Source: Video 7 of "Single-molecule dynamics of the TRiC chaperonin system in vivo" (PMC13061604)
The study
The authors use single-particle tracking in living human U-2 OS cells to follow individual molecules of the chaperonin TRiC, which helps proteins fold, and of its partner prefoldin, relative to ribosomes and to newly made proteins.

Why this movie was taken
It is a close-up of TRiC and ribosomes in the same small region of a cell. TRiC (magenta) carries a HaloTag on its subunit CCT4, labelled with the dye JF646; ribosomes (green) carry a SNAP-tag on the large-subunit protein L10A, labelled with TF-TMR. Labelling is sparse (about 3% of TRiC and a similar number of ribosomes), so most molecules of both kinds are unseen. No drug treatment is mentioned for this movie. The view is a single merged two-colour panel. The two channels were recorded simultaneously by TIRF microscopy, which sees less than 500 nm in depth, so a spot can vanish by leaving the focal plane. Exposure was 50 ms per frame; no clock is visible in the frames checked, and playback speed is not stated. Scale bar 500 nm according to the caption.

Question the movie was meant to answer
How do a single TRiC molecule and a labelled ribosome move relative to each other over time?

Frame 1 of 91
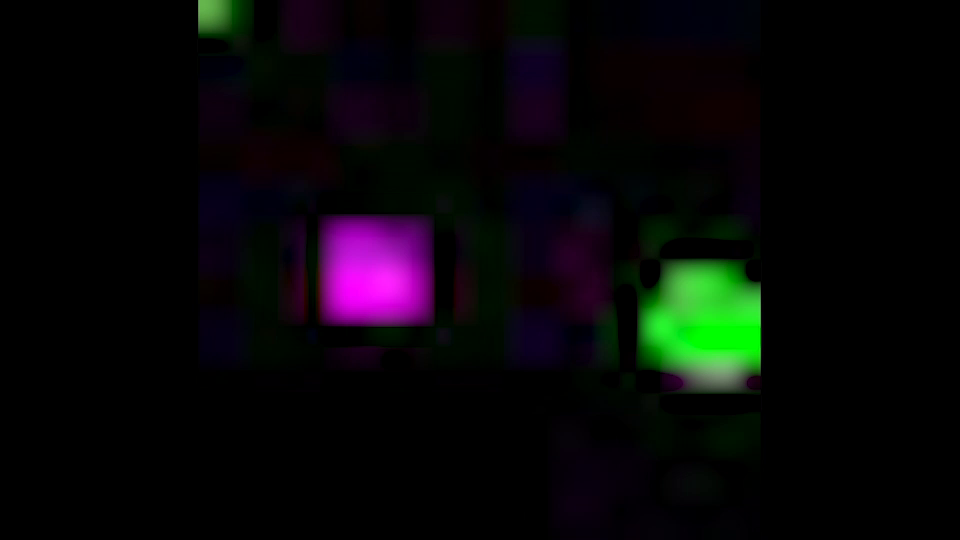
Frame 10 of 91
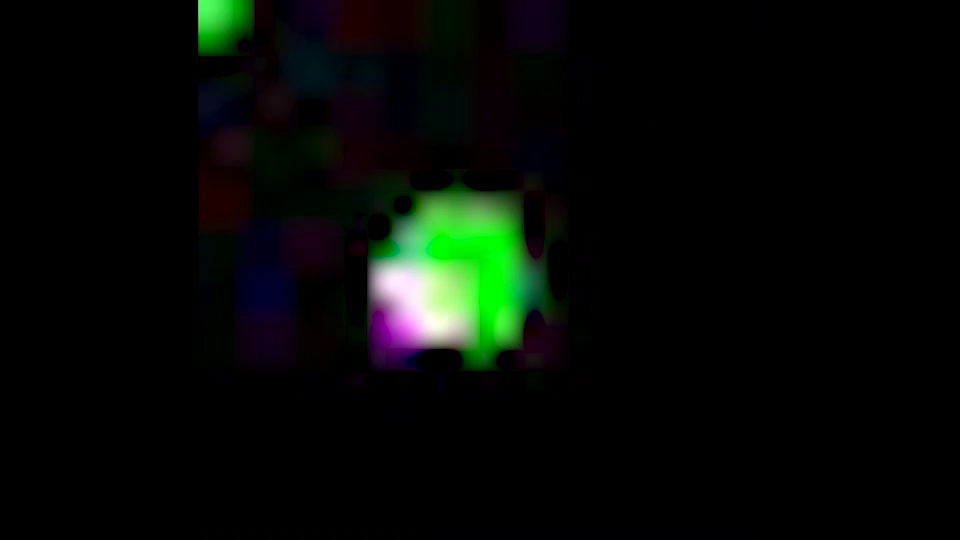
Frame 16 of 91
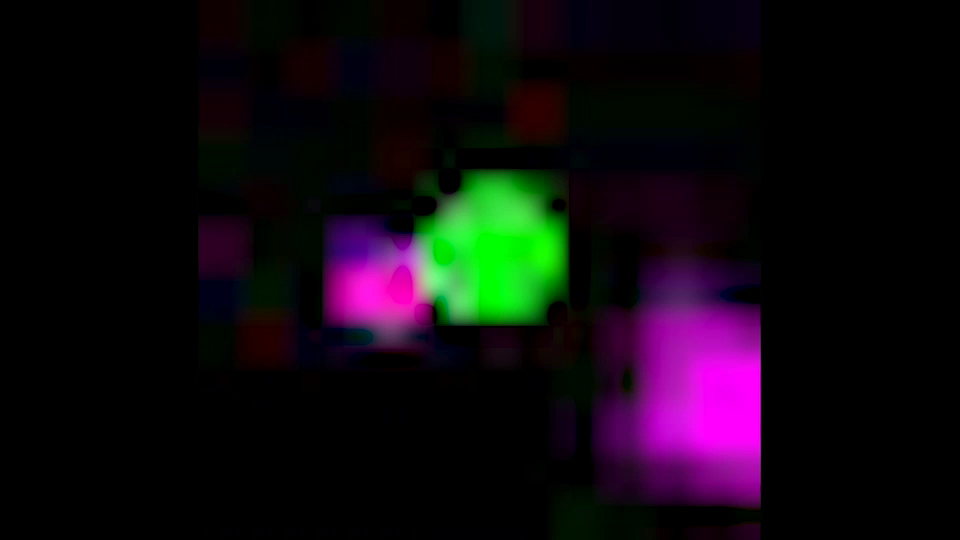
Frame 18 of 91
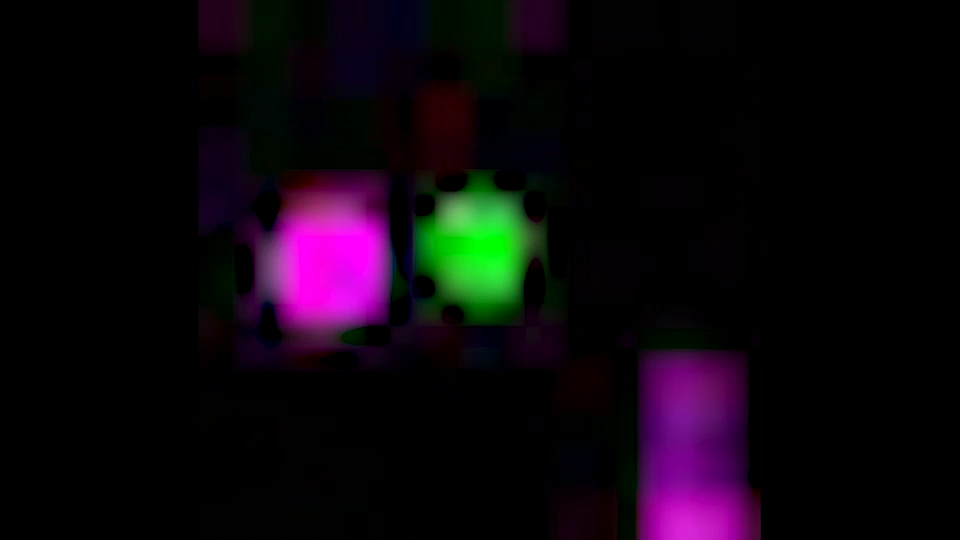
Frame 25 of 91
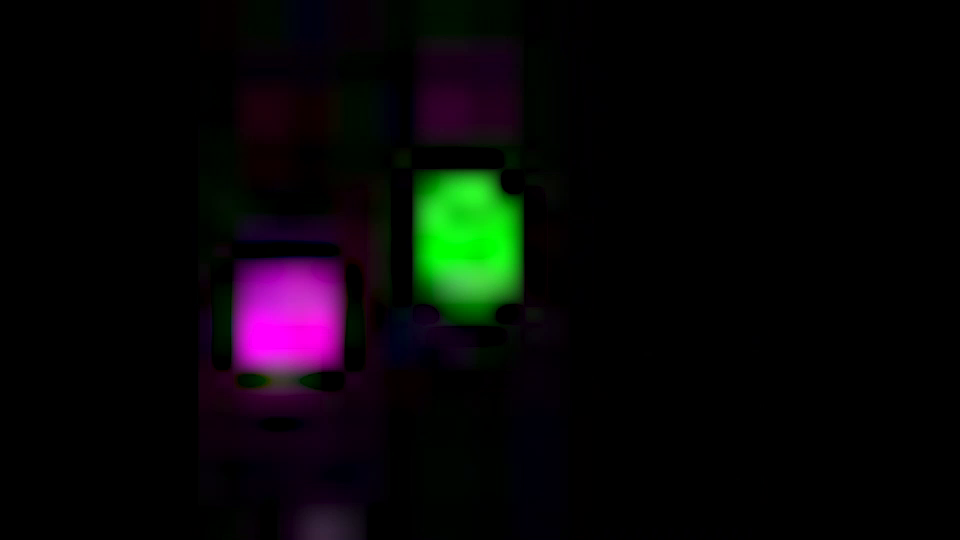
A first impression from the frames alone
TRiC lingers at, and returns to, one site beside the ribosome instead of on it. Seen: a CCT4 signal occupies this flank from frame 1 to about 25. It jumps at 26, withdraws to the margin at 44-57, and a compact TRiC is again in nearly the same area at 61-70. Most of the time it is separated from the L10A signal by a gap. Established: a freely diffusing particle of about 1 MDa should leave such an area within a few exposures. Inference: the site may retain TRiC independently of the labelled ribosome, through an unlabelled ribosome of the same polysome, actin or a membrane, so TRiC may be held near ribosomes by local structure. The return could be the same molecule (a residence of roughly 2.8 s) or a newcomer using the same site. The retention may matter more than any direct contact in this movie.

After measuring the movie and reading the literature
TRiC wanders near a ribosome; already plotted
In this one event, a folding-machine signal stays mostly on one side of a labelled ribosome for almost three seconds, but it drifts rather than keeping one fixed spot, and the source paper already shows and plots this same event.

TRiC folds newly made proteins. The question is whether one TRiC is held at a particular place beside a ribosome rather than on it. Three decisive tests could not be run: raw tracks, a structural marker, and drug-treated close-ups. The population test that could be run came out against a special site. Everything about the site itself rests on one event.

What is seen. The movie has 73 real exposures. CCT4 signal lies mostly west or south-west of the ribosome: in 16 of 20 exposures at frames 1-25, 14 of 14 at 26-43 and 8 of 8 at 61-70. This flank is the most occupied area of the crop, 40-42 of 73 exposures, as the first reader said. But it is not one site. None of 8 late positions lies within 250 nm of the frames 1-16 mean, where all 12 early ones lie, while 5 of 8 overlap the later stay at 18-25. The mean shifts by 413, 334 or 215 nm according to the early window; distance from the ribosome climbs from 0.43 to about 1.16 um and falls to 0.78 um. That is wandering out and back.

Identity is unproven. The spot is undetected or very dim at frames 11, 13 and 15, twice as bright at 18, fuses with bright bodies at 36-40 and 50-53, and is undetected at 58-59.

In one whole-cell movie, CCT4 spots away from labelled ribosomes also outlast shuffled controls (16 long tracks against 0-1). A persistently occupied flank occurs at 0 of 72 labelled ribosomes and about 1% of displaced positions; the same measurement recovers an injected 30% as 29%. That is 2.5 s of one compressed movie, with most ribosomes unlabelled, so a rate up to about 4% is not excluded. Two of three other close-ups show side-by-side persistence, but they lack ribosome label, were selected, and could carry a constant camera offset.

The paper already owns the result. Fig. 4a shows this event and Fig. 4d plots this distance; the text reports confinement up to 1.5 um for 0.5-2 s, and Fig. 5d models it. Its off-state statistics are for actin clients, and referees criticised the in-focus selection. Cryo-tomography finds TRiC clusters unrelated to polysomes; mRNA tracking finds corralled hot-spots.

Conclusion (inference): slow, possibly retained motion in one selected event, already reported. What retains it is untested; a discrete anchor remains a weak possibility.

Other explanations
1. At least one handover between molecules in frames 1-70 (about 50%; compatible with the best reading). For: dim exposures 11-15, doubling at 18, merges, loss at 58-59, 0.5 um linking with no frame gap, and about 0.4 CCT4 spots per um2 in Video 1, or about 0.3 chance candidates per frame within the radius (estimate from another cell). Against: most steps are below 0.33 um, and the 58-59 loss may be the tight crop, since Fig. 4d peaks near 1.5 um.
2. Discrete structural anchor (unlabelled ribosome, actin, membrane), the first reader's idea: about 10%. For: same side for ~2.7 s; occupancy peak; partial overlap of late and 18-25 positions. Against: 0 of 8 overlap with 1-16, excursion above 1.1 um, 0 of 72 in Video 1. Needed tests (marker, puromycin or latrunculin close-ups) could not be run.
3. Fixed camera offset: below 5% here, because the offset turns from W to S within the same crop. Less easily excluded in Videos 8 and 9, where direction is constant (0.86, 0.87).
4. Selection of the example because TRiC returned: certain to contribute, and it makes the within-crop occupancy peak uninformative about frequency.

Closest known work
Nearest: PMC13061604 (opened), the source paper: same event, same measurement, same interpretation of local retention. Left as new: only the description of side preference and drift in this one track, and its dropouts and merges; no new biology.
PMC11754096 (opened, passages): cryo-ET in human cells; closed TRiC clusters, slight enrichment at the ribosome exit side, clusters unrelated to polysomes. Static and at tens of nm, so no residence times.
PMC4764586 (opened, passages): beta-actin mRNA and ribosomes are corralled at focal adhesions; same idea of local confinement, different molecules.
PMC10312499 (search abstract only): polysome collapse raises mesoscale particle diffusivity; a generic crowding alternative.
Gade et al. 2025 is cited by the authors; I did not find it in PMC.

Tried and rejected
First Video 1 analysis used a wrong scale bar and crashed; redone with the real 64 px bar. Flank occupancy at ribosomes was tested at three detection thresholds; it was never higher than displaced (for the loosest, any flank occupied >=60% of frames at 9.7% of 72 ribosomes against 12.3% displaced). The 9.2-fold CCT4 excess within 0.2 um of ribosomes, and the deficit at 0.2-0.5 um (0.40-0.54), in a check may come from colour bleed, compression or the spot detector, so neither is used; synthetic spots served as the positive control. Brightness was not used to count molecules because the display saturates. Results against my reading: the highest within-crop occupancy is on the claimed flank (40-42 of 73), 45 of 73 for the disk at the early mean, although that includes the ribosome-adjacent second contact and passing bodies, and 5 of 8 late positions overlap the 18-25 area. Second 'on' event: at frame 71 only a faint spot remains at left while a bright body arrives from the lower right by 73, so the returning molecule need not be the left one.

